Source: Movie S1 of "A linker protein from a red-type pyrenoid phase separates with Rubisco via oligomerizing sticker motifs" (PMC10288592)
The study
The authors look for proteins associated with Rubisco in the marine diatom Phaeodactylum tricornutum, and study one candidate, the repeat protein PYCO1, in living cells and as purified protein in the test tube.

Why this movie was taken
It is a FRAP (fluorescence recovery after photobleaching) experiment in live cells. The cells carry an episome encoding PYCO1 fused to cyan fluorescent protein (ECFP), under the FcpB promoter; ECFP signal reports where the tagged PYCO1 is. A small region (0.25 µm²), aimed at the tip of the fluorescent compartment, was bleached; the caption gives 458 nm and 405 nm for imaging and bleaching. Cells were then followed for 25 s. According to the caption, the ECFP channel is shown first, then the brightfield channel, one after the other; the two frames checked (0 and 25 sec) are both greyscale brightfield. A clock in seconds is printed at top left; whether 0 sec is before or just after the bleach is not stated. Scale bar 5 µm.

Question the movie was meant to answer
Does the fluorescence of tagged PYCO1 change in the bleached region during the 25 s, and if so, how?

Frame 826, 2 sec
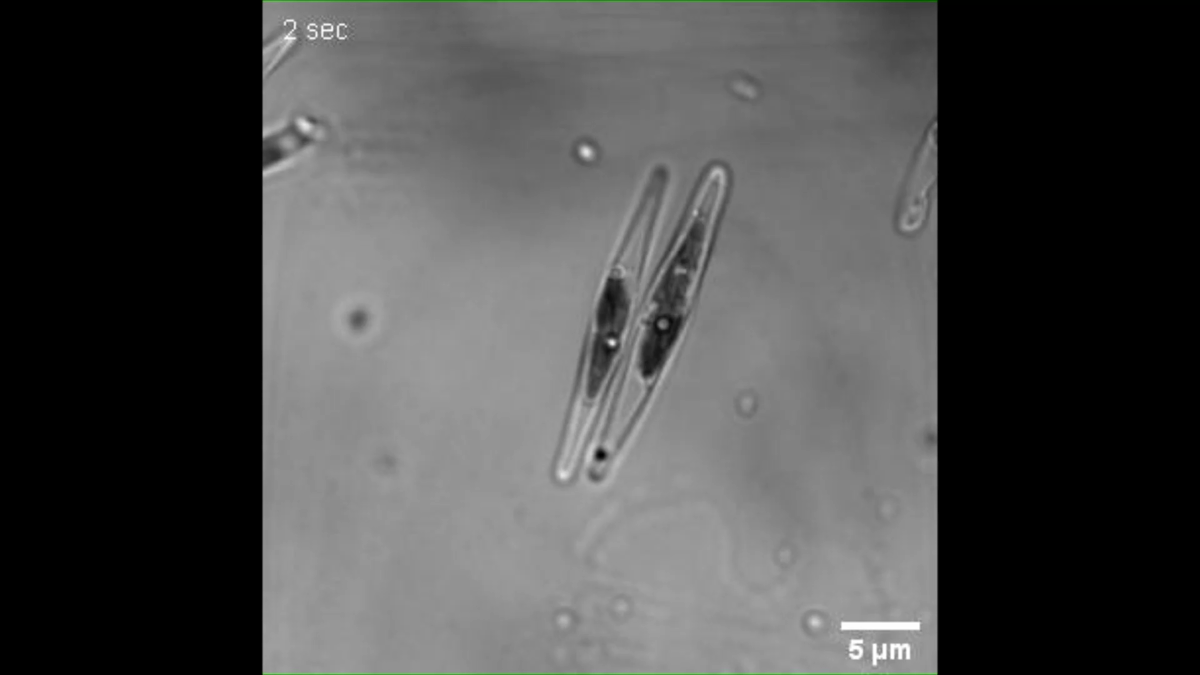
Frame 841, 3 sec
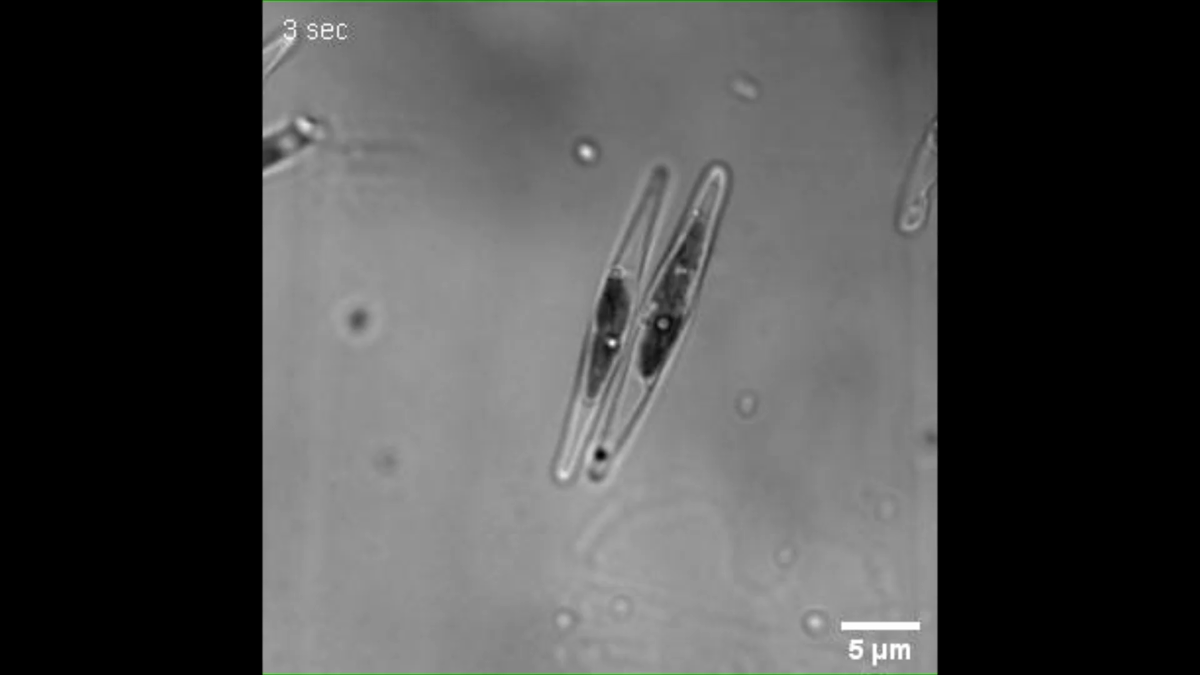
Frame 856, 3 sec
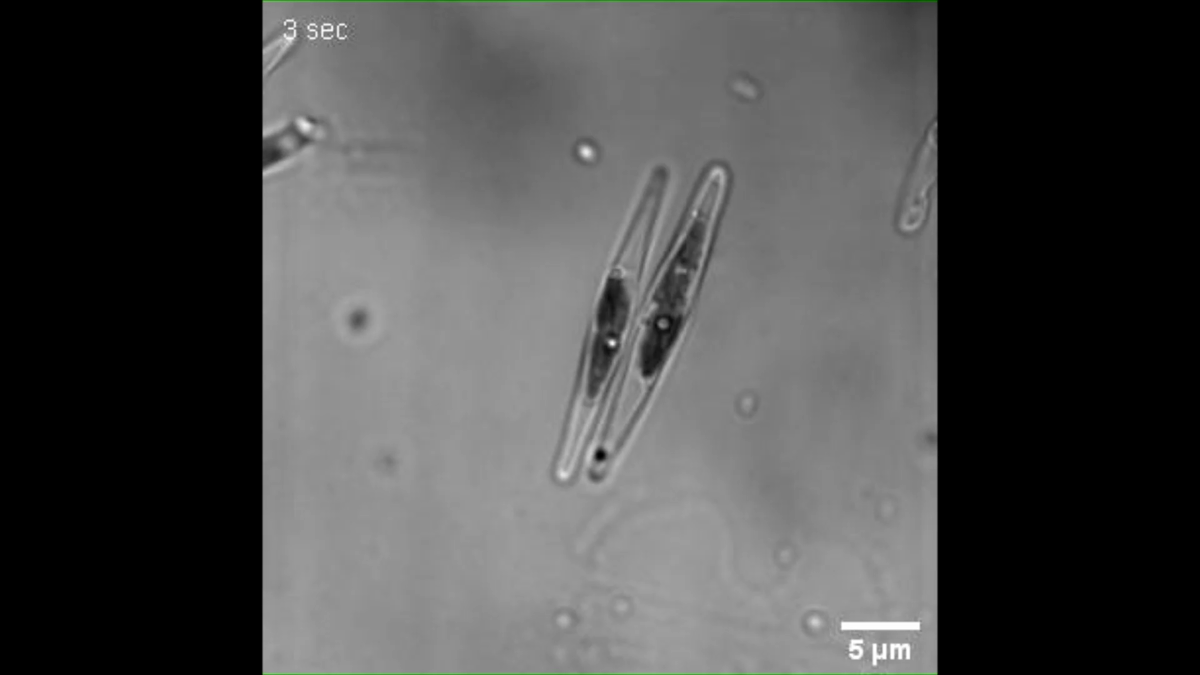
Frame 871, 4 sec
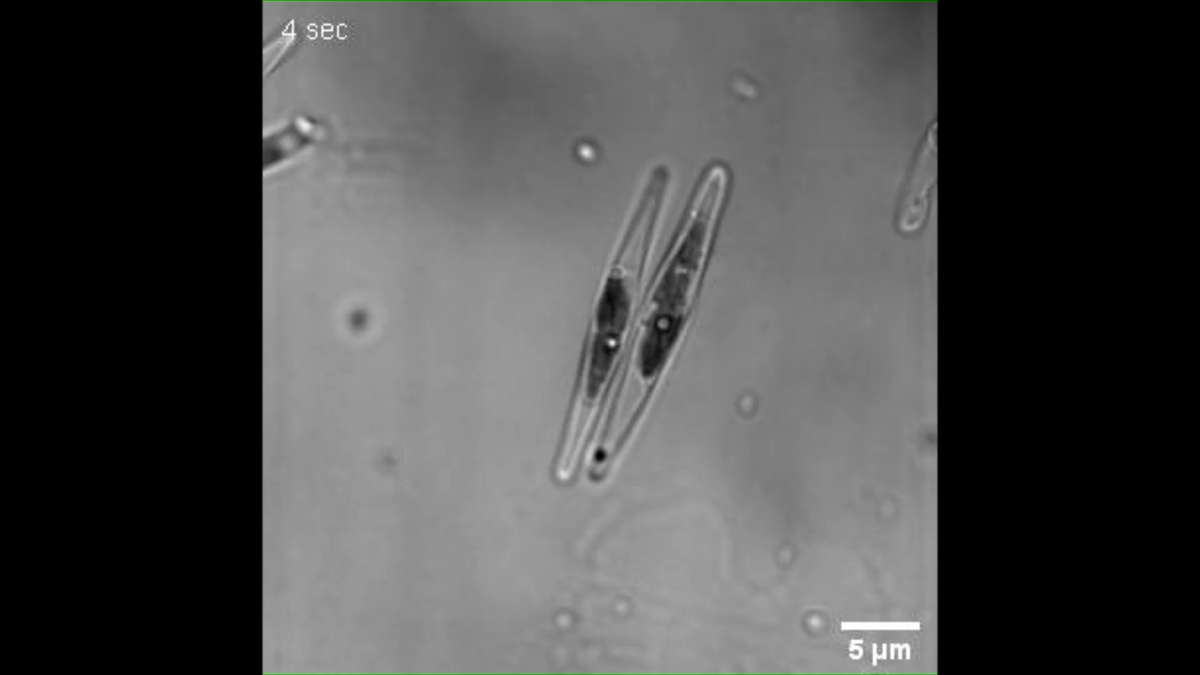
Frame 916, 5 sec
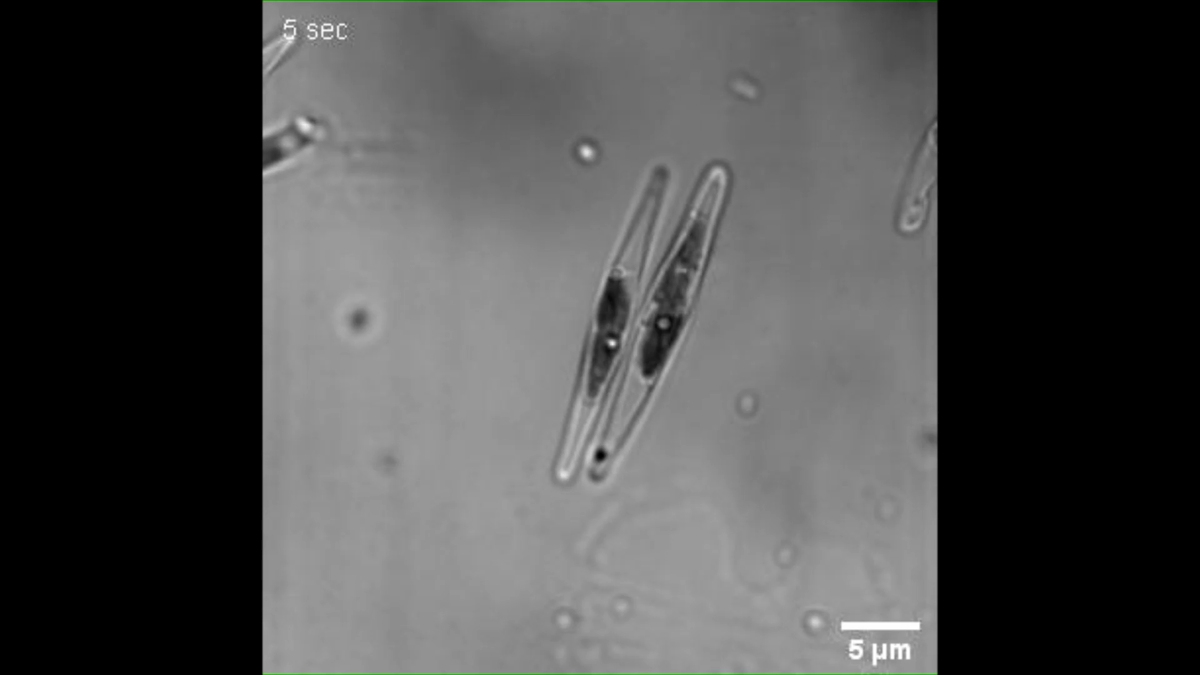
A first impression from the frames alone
Tagged PYCO1 barely refills a sub-micrometre spot, so the compartment behaves as nearly fixed in the living cell. The notes put the ECFP spot at 23% of its original brightness just after the pulse and about 27% at 25 sec, with a sharp edge against the bright rod throughout. The brightfield sheets show plastid and cell outline in place over the same period, so drift is a poor explanation. Established: the Chlamydomonas pyrenoid matrix mixes within about 20 seconds (PMC10473226), and EPYC1 in reconstituted droplets recovers with a half-time near 10 seconds (PMC6265248). Inference: PYCO1 is held by many or strong contacts, or forms a very viscous or gel-like phase. This would be a different way of building a pyrenoid from the fast-mixing algal linker. Limits: one bleached cell, about 22 seconds, a tagged episomal protein, and possible light-induced crosslinking.

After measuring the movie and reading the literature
Bleached spot in diatom pyrenoid barely refills
In the one diatom bleached in this movie, a small dark spot made in a fluorescent pyrenoid protein barely refills in 22 seconds, exactly as the source paper reports and plots from 21 recordings; why it stays dark is not tested in the cell, and the laser also marked the plastid at that spot.

The diatom pyrenoid is a rod of packed Rubisco inside the plastid, and PYCO1 is its linker protein. The question is whether PYCO1 molecules swap places within seconds, as the green-algal linker EPYC1 does.

Three tests that would settle the cause are missing from the movies: a lower bleach dose, longer follow-up, and bleaching of Rubisco in the same cells. What follows about cause is inference.

In the one bleached cell, exchange is slow. The fluorescence half holds 50 distinct images about half a second apart, five of them before the pulse. The pulse cuts a gap just inside one end of the rod. Brightness there falls to about 25% and reaches 30% after 22 s (32% after correction with the untouched neighbour); about a tenth of the lost signal returns. The edge stays near 0.2-0.25 um wide. A diffusion fit gives 0.0003 um2/s, range 0.0002-0.0007; simulated recovery at 0.003 or more was detected easily. Sideways drift is under a pixel. Against a clean reading, the bleached rod dims more than its neighbour, mostly at its far end, and the display floor is clipped.

The finding is the paper's own. The text says PYCO1-ECFP did not recover within 25 s, citing this movie, and Fig. 1F plots n = 21, from about 0.30 to 0.37. Pure PYCO1 droplets recover with a 9 s half-time; with 2.5 Rubisco per PYCO1 it is about 9 min, and Fig. S5D agrees. The Discussion proposes a viscous, Rubisco-saturated matrix; a review repeats this. I put that cause at about 70% in the cell.

The words 'nearly fixed' are too strong: slow, non-zero exchange fits best, and 22 s cannot tell a slow liquid from a gel.

One detail goes unmentioned in the passages I searched. In brightfield, the patch over the gap brightens in one image from 69 to 123 grey levels, the strongest change in the dark cell area at the pulse, and ends near 98. By the end, other places have changed as much (1.5% of dark pixels), so only the jump, not its persistence, is special to the spot. Pigment loss is a likely cause (inference). The pulse was 100 passes at full power. The spot was thus disturbed, and damage might add to the immobility; about 15% as main cause, untested.

Verdict: real, in 1 of 1 bleached cell here, already published with n = 21, low interest.

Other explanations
1. Light damage or crosslinking at the spot (100 passes at 100% of 458 and 405 nm). For: brightfield jump exactly there at the pulse, seen in 1 of 1 bleached cell. Against: PYCO1 is slow in Rubisco-rich droplets bleached at 488 nm, 70%, 10 passes. A brightfield change shows an optical change, not crosslinking. About 15% as main cause; no dose test exists.
2. Geometry (spot near a closed end, small stub beyond). Against: the model includes closed ends and still would show D = 0.003. About 5%.
3. Drift, focus or display. Against: lateral shift under 1 px, stationary edge. For: uneven far-end dimming and the clipped floor. Could change the 10% figure, hard to hide a full refill. About 5%.
4. ECFP photoswitching: could produce the small rise without transport (artefact known, PMC4169462). It would make true exchange lower still; not tested here.
5. Internal barrier: rod continuous before bleach; none seen, not excluded. About 5%.

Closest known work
Nearest: PMC10288592 (opened), the source: same movie, same observation, same contrast with the algal linker, same explanation. Left over as new: only an in-cell D estimate from one cell and the unmentioned brightfield mark. PMC13655443 (opened, passages): review restating slow in-vivo PYCO1 FRAP and its constraint by Rubisco; also slow hornwort RbcS-STAR condensates. PMC11570498 (opened, passages): Chlorella linker, whole-droplet half-time about 201 s in vitro. PMC6265248 (opened, passages): EPYC1 droplets about 10 s. PMC10473226 (opened, passages): Chlamydomonas matrix mixes in about 20 s. PMC4169462 (opened, passages): photoswitching in FRAP. The original 2017 Chlamydomonas FRAP paper was not opened.

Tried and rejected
Drift as cause (shift under 1 px). Loss near the spot as a sign of refilling (dimming is strongest at the far end). Fast diffusion hidden by noise (injected D of 0.003 or more was detected). Zero mobility (0 of 200 resamples, but photoswitching could mimic this). Stub feeding the gap (stub/reference flat, p = 0.95). Lasting brightfield mark as unique to the spot (rejected: unique at the pulse, not at the end). Movies S2 and S3 as FRAP repeats (no bleach).

